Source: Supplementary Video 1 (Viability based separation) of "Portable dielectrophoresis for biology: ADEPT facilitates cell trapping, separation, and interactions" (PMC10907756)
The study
The authors built a compact signal generator with a graphical interface that drives six microelectrodes independently. Dielectrophoresis moves cells in a non-uniform electric field according to their electrical properties: towards the electrodes (positive) or away from them (negative), depending on signal frequency. The phase given to each electrode shifts where the field is weakest.

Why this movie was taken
It films a mixture of live and heat-killed baker's yeast (Saccharomyces cerevisiae; mixed 1:1) in low-conductivity DEP buffer, stained with methylene blue. Dead cells take up the dye and look blue; live cells stay transparent. Single brightfield view, 40x. The six black bars are the gold electrodes, 30 µm wide at the tips, around an imaging zone of about 100 µm diameter. Printed text gives the trap setting, the frequency and each electrode's phase; signals of 200 kHz and 4 MHz are used. Some cells are settled on the chip. Recording was at 10.21 frames/s; playback speed is not stated, and no clock or scale bar is visible in the frames shown.

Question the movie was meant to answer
How do live and dead yeast respond, in position and grouping, when the frequency and phases of the signals are changed?

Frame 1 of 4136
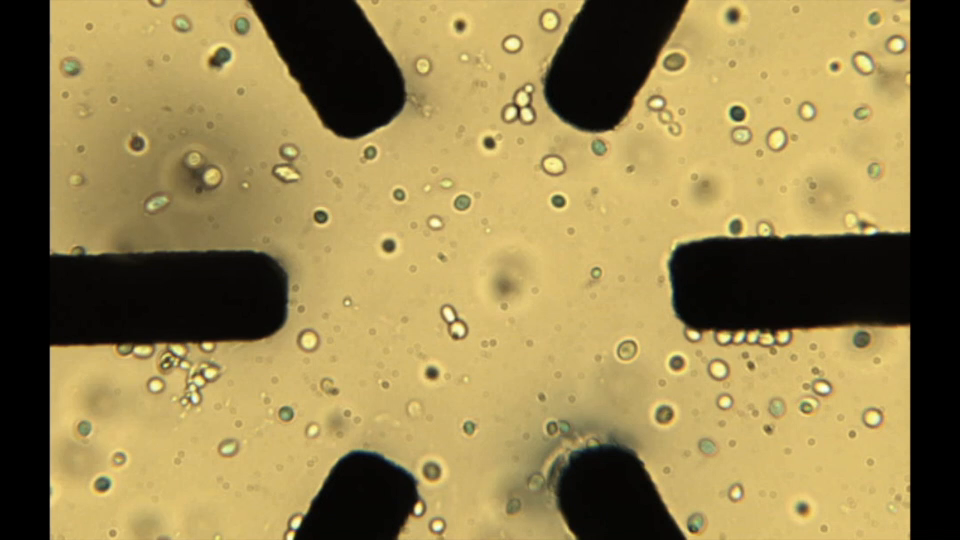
The system is a suspension of single-celled baker's yeast in two physiological states, which the six electrodes will probe electrically. A living yeast keeps an intact, poorly conducting plasma membrane around an ion-rich cytoplasm. It stays clear because its membrane limits methylene blue entry and its metabolism reduces the dye to a colourless form. Heat killing ends that metabolism and makes the membrane leaky, so dye enters and, as known from other work, ions escape. In low-conductivity buffer, these differences should change how each cell polarizes at 200 kHz and 4 MHz, and so whether it moves toward the electrodes or away. Changing the phases should move the field minimum where repelled cells could gather.

For now, the two populations are largely intermixed: stained and clear cells are scattered between the electrodes, with no compact group at the centre. A clear pair there is probably a mother with its bud, or two adhering cells. Blurred cells lie at other depths, so not all have settled. Clear cells already form a row along one electrode's edge, and a clump sits beside the opposite one. This could reflect earlier positive dielectrophoresis or simple adhesion. No setting is printed yet, and one frame cannot show whether a field is acting.

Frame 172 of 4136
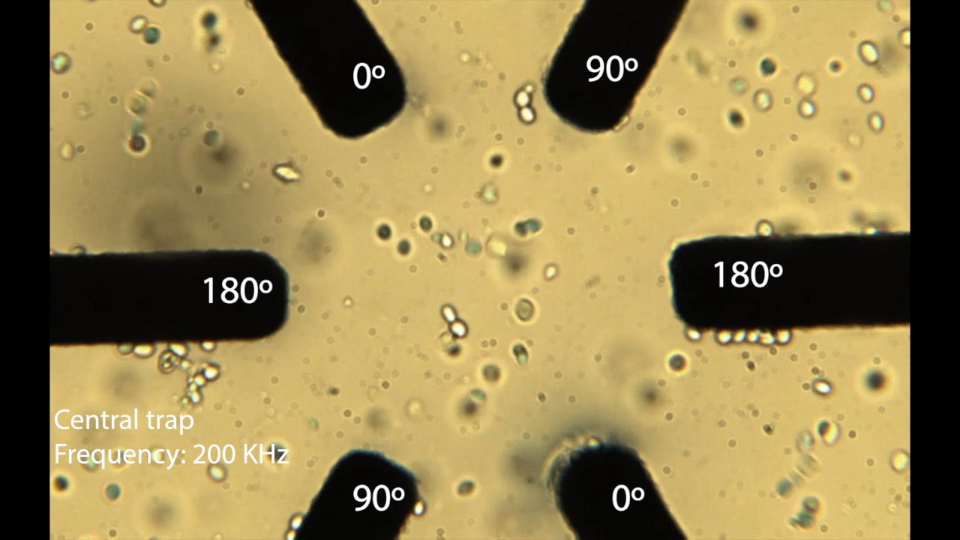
Both live and dead yeast now appear to be repelled by the electrodes, consistent with negative dielectrophoresis in the 200 kHz central trap. The cells stayed almost still for most of the interval, then shifted abruptly near its end. Stained cells and several clear ones have left the electrode tips and gaps for a loose, mixed cloud in the middle, so this setting collects cells without yet sorting them by viability. Many are blurred, probably because repulsion is also lifting them off the chip.

At this frequency, a live cell's intact membrane probably still screens much of its conductive cytoplasm, so the whole cell polarizes less than the buffer. A dead cell's leaky interior may do so because it has lost ions.

The clear row along one electrode, the opposite clump and the central pair barely moved, which favours adhesion over present attraction. The small cluster near a 90° electrode lost cells, so some attachments are weak.

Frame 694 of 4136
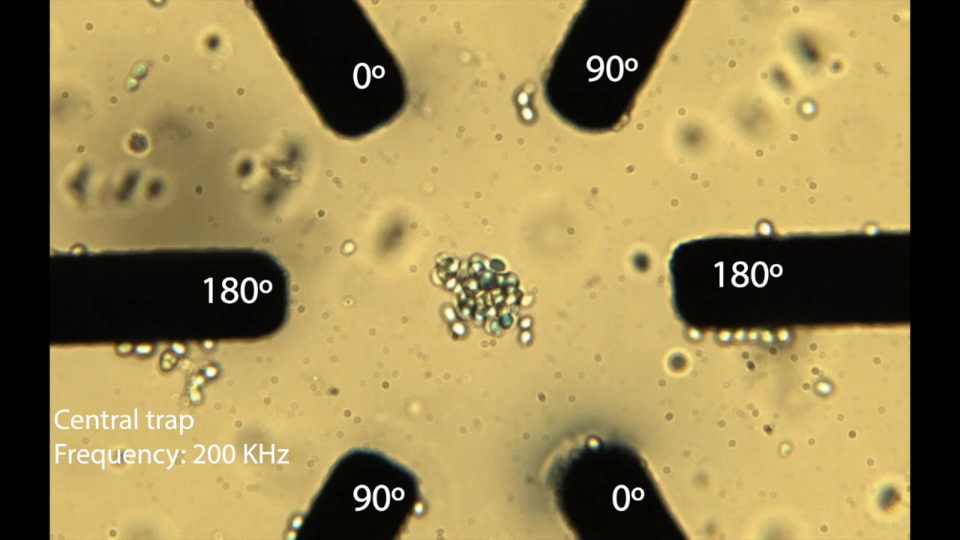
Live and dead yeast are now packed together at the field minimum, so the 200 kHz central trap concentrates cells without separating them by viability. Opposite electrodes share a phase, so their fields should cancel at the centre, and cells repelled from every side end up there. The core formed early, from clear as well as stained cells, then grew as more arrived through the gaps between electrodes, at one point as a file of mostly stained cells. That early mixture strengthens the reading that both show negative dielectrophoresis here.

Many arrivals were blurred and sharpened on joining, so they probably sank or were pushed down into the trap. The cluster ends broader because it has gained cells. Part of its looser, brighter look is a focus change: two stained cells waiting at its edge turn bright within a few frames as the focal level shifts, so brightness alone cannot mark a cell as live at the end.

Farther out, out-of-focus cells line up in short rows, probably because neighbouring induced dipoles attract end to end. The central pair and the electrode-edge row stay put, consistent with adhesion, while the opposite clump has lost a few cells.

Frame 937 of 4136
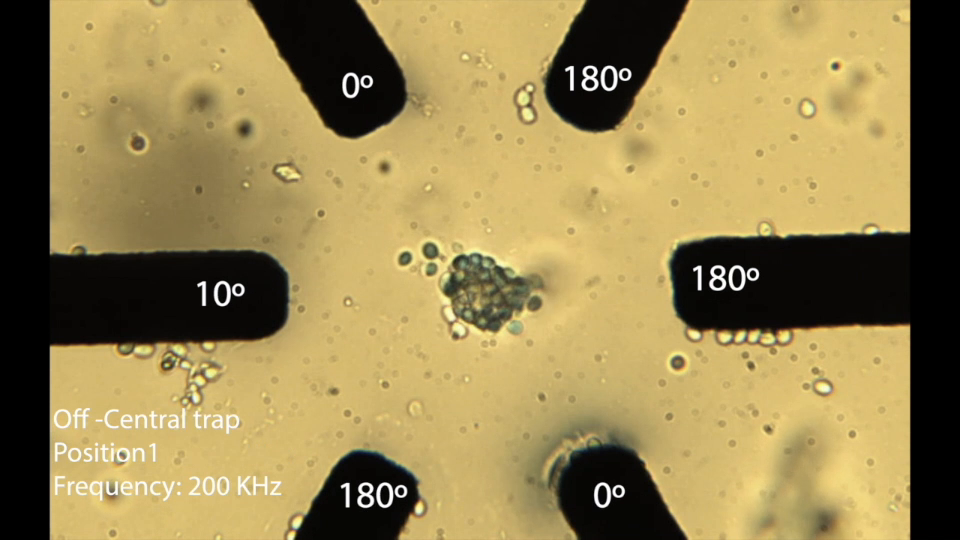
The yeast keep collecting at the central field minimum and now pile upward as well as sideways. Cells converge from both flanks as small groups, at first well out of focus, and the aggregate gains blurred cells above its sharp rim. One pale, stained cell edges in from outside, slowing as it reaches the cluster, where negative dielectrophoretic force should weaken. Induced-dipole attraction may help hold neighbours together.

The cluster's looseness and brightness come and go as the focal level shifts, even changing the look of the fixed pair near the upper electrode. The darker cells therefore cannot be read as new dye uptake or death.

The new off-centre phases should move the field minimum, but the cluster has not yet visibly shifted. The label may have only just changed, or crowding and drag may delay a response. The clear pair at the cluster's edge stays put, still consistent with adhesion.

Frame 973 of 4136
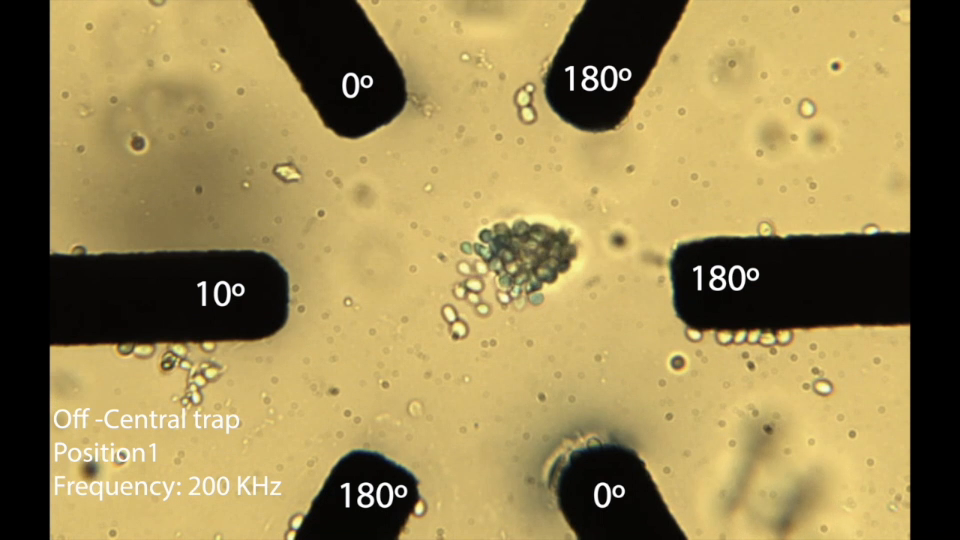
The aggregate has followed the field minimum off centre, still as one mixed population, and has shed part of its lowest layer on the way. Opposite electrodes on the horizontal axis now carry 10° and 180°, so their fields should no longer cancel midway. The pile surges toward the gap between the two neighbouring 180° electrodes, smeared by its own speed, then stops almost completely: the steep early push fades as cells reach the new minimum. Outlying stained cells are drawn along and join it. This prompt response argues against my suggested delay from crowding; the label had probably just changed.

Dye is plain in the pile's trailing half, while its blurred leading half shows much less, so live cells probably travel with the dead. A single-layer trail of clear cells, with a few pale stained ones, is left behind beside the stationary pair. These cells probably lay beneath the pile and are held by contact with the chip. Weaker negative dielectrophoresis in live cells at 200 kHz could also contribute, and this interval cannot separate the two.

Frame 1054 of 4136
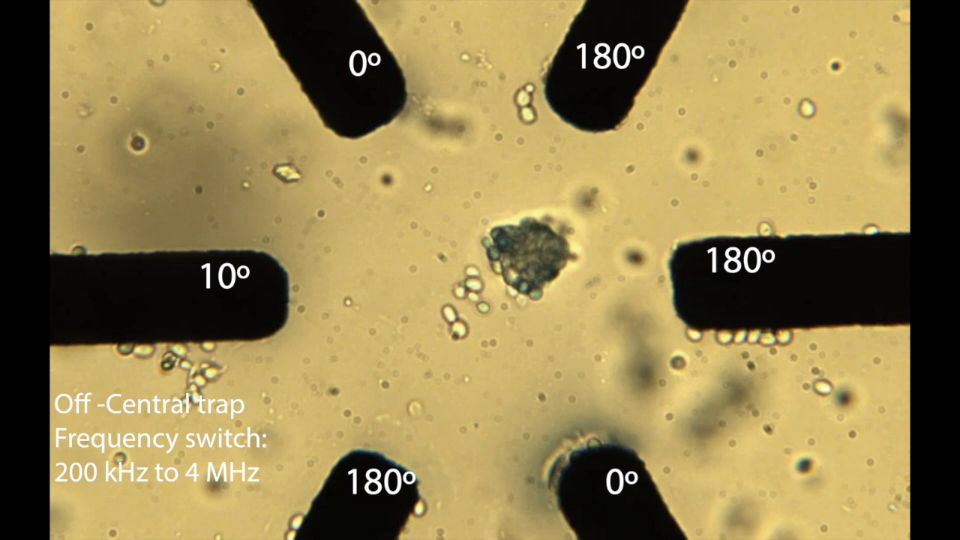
The yeast aggregate keeps tightening at the shifted 200 kHz minimum. Its loose edge is drawn in and its middle blurs, so cells are probably heaping upward. Several cells closest to it in the trail are absorbed, but the clear pair and a handful of mostly clear neighbours stay. Those neighbours may simply adhere more strongly, so this is still not clear sorting by viability.

A dark cell from the right joins the rim, and others hover nearby. Farther out, blurred chains drift slowly inward through the gaps, the larger ones lying roughly across the gap between a 180° and a 0° electrode. This fits dipole-linked cells aligned with the field while being repelled. One faint, rod-like object instead turns as it moves away from the trap and fades; it may be debris or differently polarized.

The switch to 4 MHz is announced only now, with no visible response. At that frequency, the field should bypass a live cell's membrane and reach its conductive cytoplasm, so live cells could now be attracted to the electrodes.

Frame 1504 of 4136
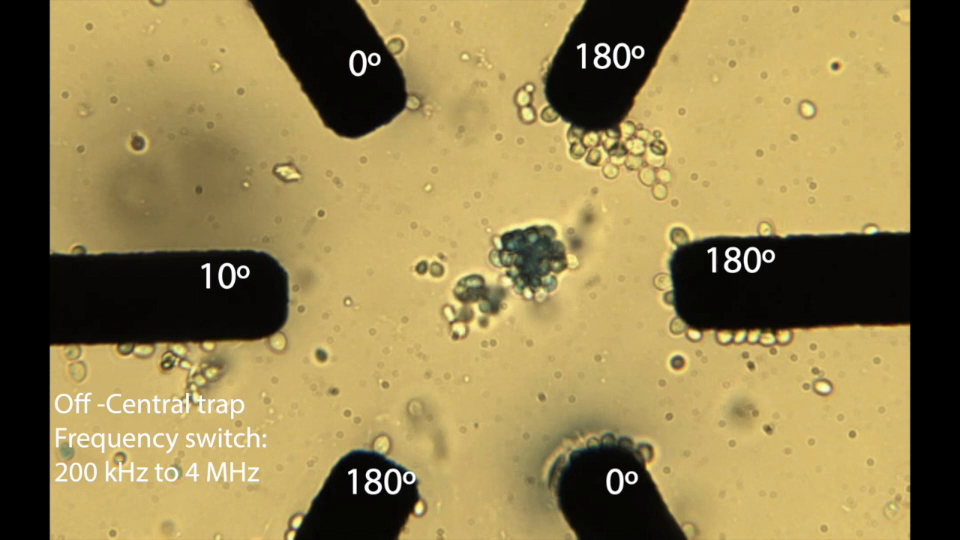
Live and dead yeast now part: most clear cells go to the electrodes, while stained cells stay at the off-centre field minimum. At 4 MHz, the field probably bypasses a live cell's membrane capacitance and couples to its ion-rich cytoplasm, giving positive dielectrophoresis, while leaky, ion-poor dead cells still appear repelled. Yeast in tap water behave alike: live cells turn from repelled to attracted near 1 MHz and dead cells stay repelled (PMC8001765).

The response is fast. Within about 40 frames, undyed cells pour out of the aggregate's blurred upper layer as a curved stream and pack against the upper 180° tip. The aggregate's footprint shrinks by about a third, exposing a stained core. The fan then persists, with short chains that suggest dipole attraction, and further pale cells line other tips, some arriving later.

Suspended dark cells keep drifting inward; some join the aggregate, and a late group settles on and beside the clear trail. A touching pair in that group turns steadily clockwise, about once every 42 frames, perhaps because the mixed phases give the local field a rotating component. Clear cells in the trail and on the aggregate's rim make separation incomplete, probably through adhesion, crowding or weak local field.

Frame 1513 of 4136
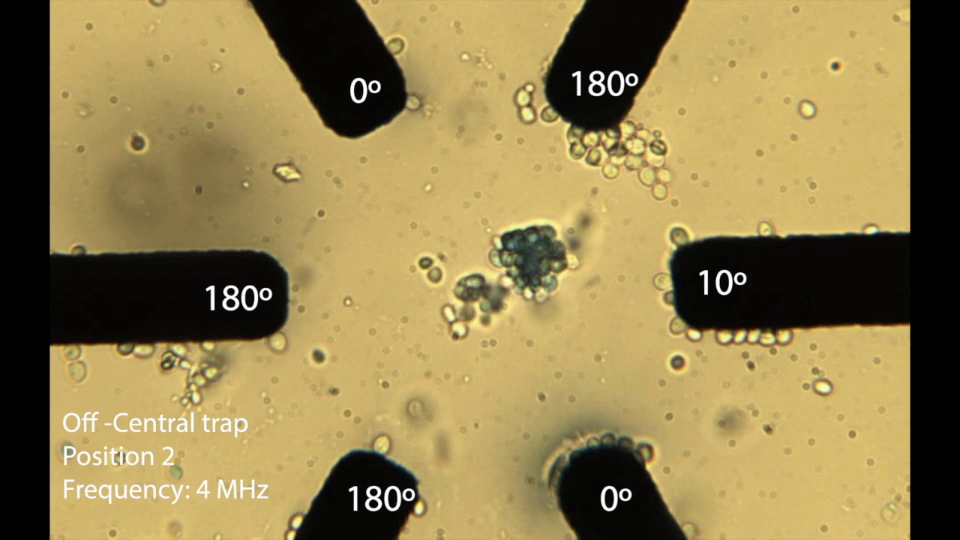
The phase pattern has just been reversed at 4 MHz, and the sorted yeast show no clear response yet. Exchanging 10° and 180° on the horizontal electrodes should move the field minimum to the opposite side of centre, toward the gap between the two electrodes now neighbouring each other at 180°. The stained aggregate has not yet moved, so repelled dead cells still mark the old minimum.

The small two-cell pair beside the clear trail swings from nearly horizontal to oblique while staying in place, but it was already turning clockwise at about this rate, roughly 50° every seven frames. Its turn is therefore not a sign of the new field. A rotating component of the field, or a local flow, could be driving it.

The clear cells stay packed at the electrode tips, as expected if positive dielectrophoresis continues at 4 MHz, although adhesion would look the same over so short an interval. A blurred suspended group drifts slightly inward, apparently still being repelled.

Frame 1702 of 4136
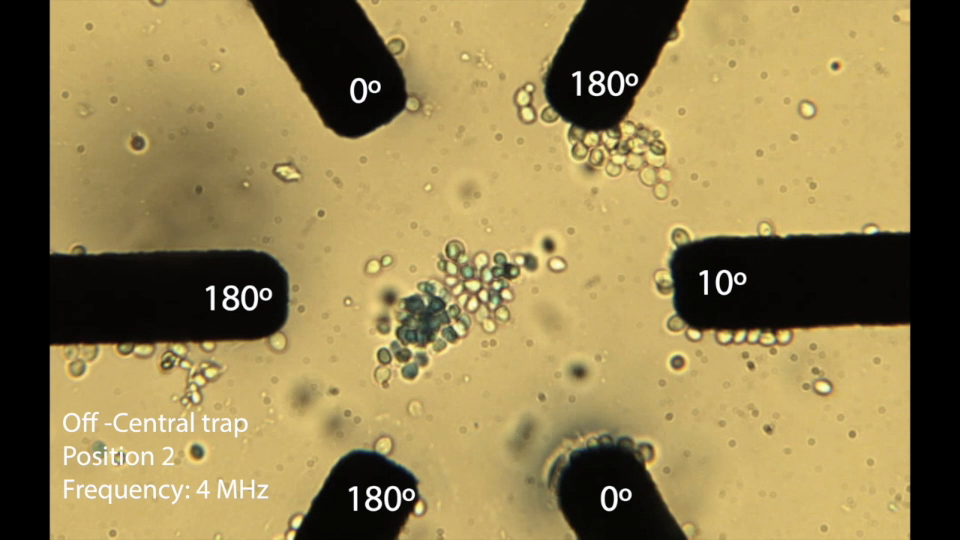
At 4 MHz the aggregate of dead yeast follows the reversed phases across the centre toward the gap between the two neighbouring 180° electrodes, leaving much of its clear fraction behind. Stained cells stretch into a stream early, then slow and regroup into a darker, overlapping heap, consistent with negative dielectrophoresis weakening near the new minimum.

The thinning pile uncovers a loose single layer of mostly clear cells mixed with several stained ones. They shift part of the way, perhaps carried by neighbours, then stall. Live cells should not be held at this minimum, but the field gradient there may be too weak to pull them to the electrodes.

The dark group that had settled on the old trail moves ahead of the heap before the heap touches it, so the field moves it directly. The round clear cell of the long-fixed pair stays until the heap covers it, consistent with adhesion. The spinning two-cell pair reverses: after turning clockwise, it makes most of a turn anticlockwise, drifts toward the horizontal 180° electrode and stops at a slant, so the phase reversal probably also reversed the local field rotation. Clear cells at the tips hold, while suspended dark cells gather beside the heap; another drifts past it.

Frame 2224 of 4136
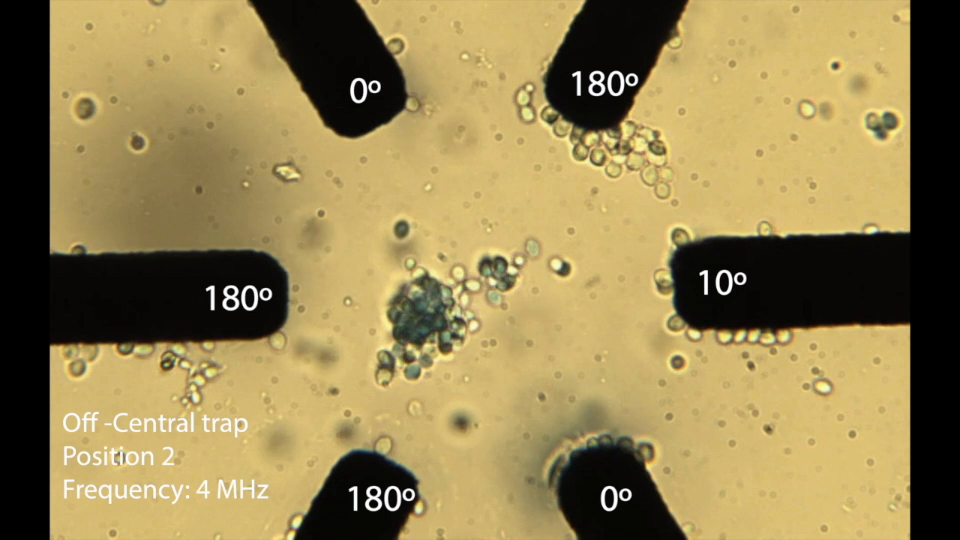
The 4 MHz trap is enriching for dead yeast from both sides: it gathers stained cells while slowly losing clear ones. The stained heap grows from a loose patch into a tall, overlapping mound as suspended dark cells keep drifting in, including a late group from between the left 180° and 0° electrodes. Meanwhile, most of the clear single layer disappears. The growing heap may hide some of these cells, but much of the ground they occupied is now bare. One pale cell visibly detaches and travels toward the upper 180° tip, as expected for positive dielectrophoresis of a live cell. The gradient I thought might be too weak therefore seems only to slow their escape.

A few clear cells remain, probably held by adhesion or neighbours. A small stained cluster also persists at the layer's outer end, and a dark cell now touches the isolated clear cell nearby, perhaps through dipole attraction. The two-cell pair is no longer distinguishable after dark cells arrived over it; it was probably swept into the heap.

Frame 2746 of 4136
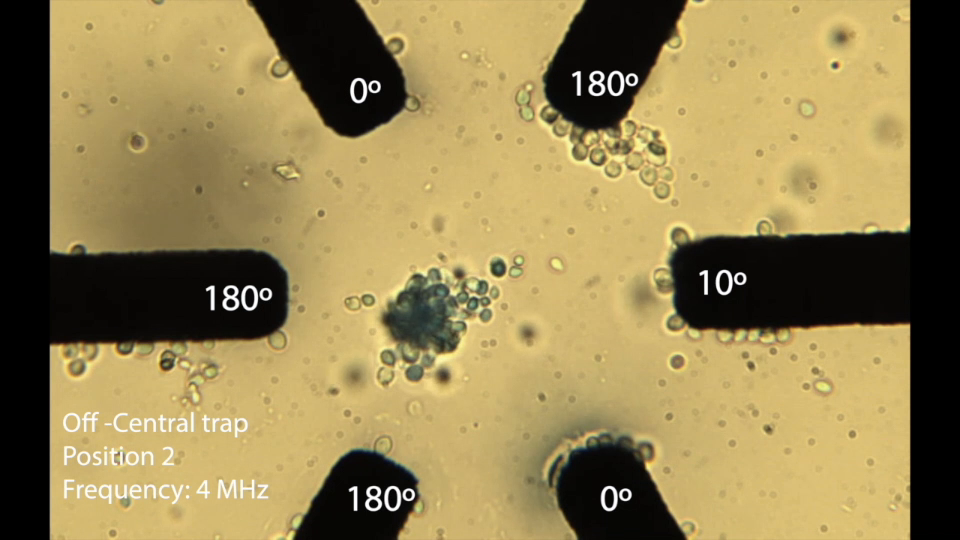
The 4 MHz trap keeps concentrating dead yeast and now draws most of its outlying stained cluster back in, so the enrichment continues without a phase change. Suspended dark cells join the mound's rim, one from above looking paler as it sharpens. Its centre blurs, probably because cells are piling higher. The outer cluster waits for about half of the interval, then contracts toward the mound, perhaps once weak adhesion gives way; a pale, faintly tinted pair at its outer end stays behind.

Viability shows best in two places. The dark cell touching the isolated clear one leaves it and moves inward while the clear cell stays put, so any dipole attraction was weak and the clear cell is probably stuck. On the opposite side, a pale cell works loose and, with a smaller partner, creeps toward the left 180° electrode, as expected for positive dielectrophoresis.

As the focal level shifts, bright bridging cells turn dull and greenish. Some look dyed beside the isolated clear cell and others do not, so brightness alone does not show which are live. A blurred dark pair seems to drift outward, possibly carried by flow above the chip.

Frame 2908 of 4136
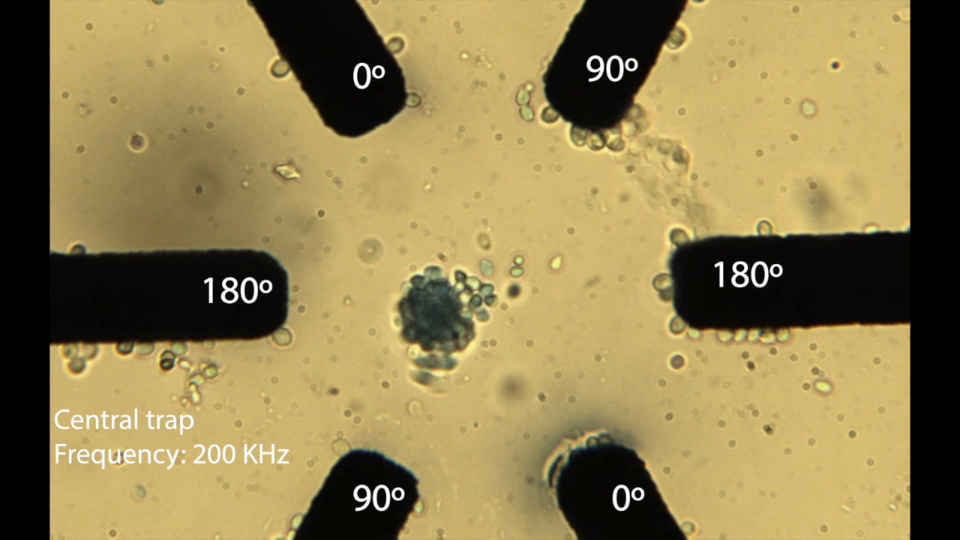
The switch to a 200 kHz central trap has just begun to undo the sorting: live yeast are leaving the upper electrode, but so far toward another electrode rather than the trap. The fan of clear cells, stable throughout 4 MHz, breaks up late in the interval, and its outer cells smear along the gap toward the right-hand 180° electrode. That tip and the upper one, now at 90°, shared nearly opposite phases before and are changed now, so the new phases may be redirecting cells that are still attracted. Loss of attraction at 200 kHz, where intact membranes should again screen the cytoplasm, should instead drive them to the centre and is not yet shown. Cells close to the tip remain. Some cells also leave the lower 0° electrode, while those beside the horizontal electrodes largely stay.

Before the switch, the dead-cell heap only gained a few stragglers, suggesting it was near steady state. Now it becomes rounder as lower-edge cells smear, but it has barely moved toward the centre. The creeping pale pair has vanished; a blurred pale cell nearby may be one of them, lifted off the chip.

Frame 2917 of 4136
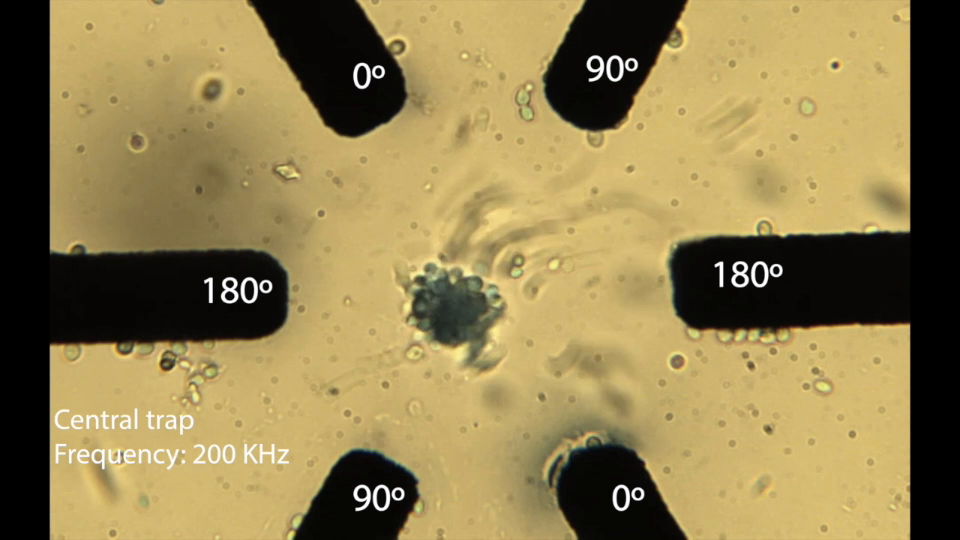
Live yeast are now flung off the electrodes toward the dead-cell heap, as their dielectrophoresis apparently turns negative at 200 kHz. This happens in two steps. The cells shed from the fan first crossed the gap and packed against the right-hand 180° electrode, so they were still attracted; the new phases probably redirected that attraction before the frequency took effect.

Then, within a few frames, the right-hand tip is stripped bare and the upper 90° tip keeps only one obvious cell. Curved, blurred streaks converge on the heap, suggesting fast cells lifted off the chip; their darkness is probably blur rather than dye. Other streaks lie outside the ring, where repulsion may drive cells outward.

The heap shifts slightly toward centre, absorbing the neighbouring bridging cells. The isolated clear cell, the pale, faintly tinted pair beside it and the row along the right electrode's lower edge stay, consistent with adhesion.

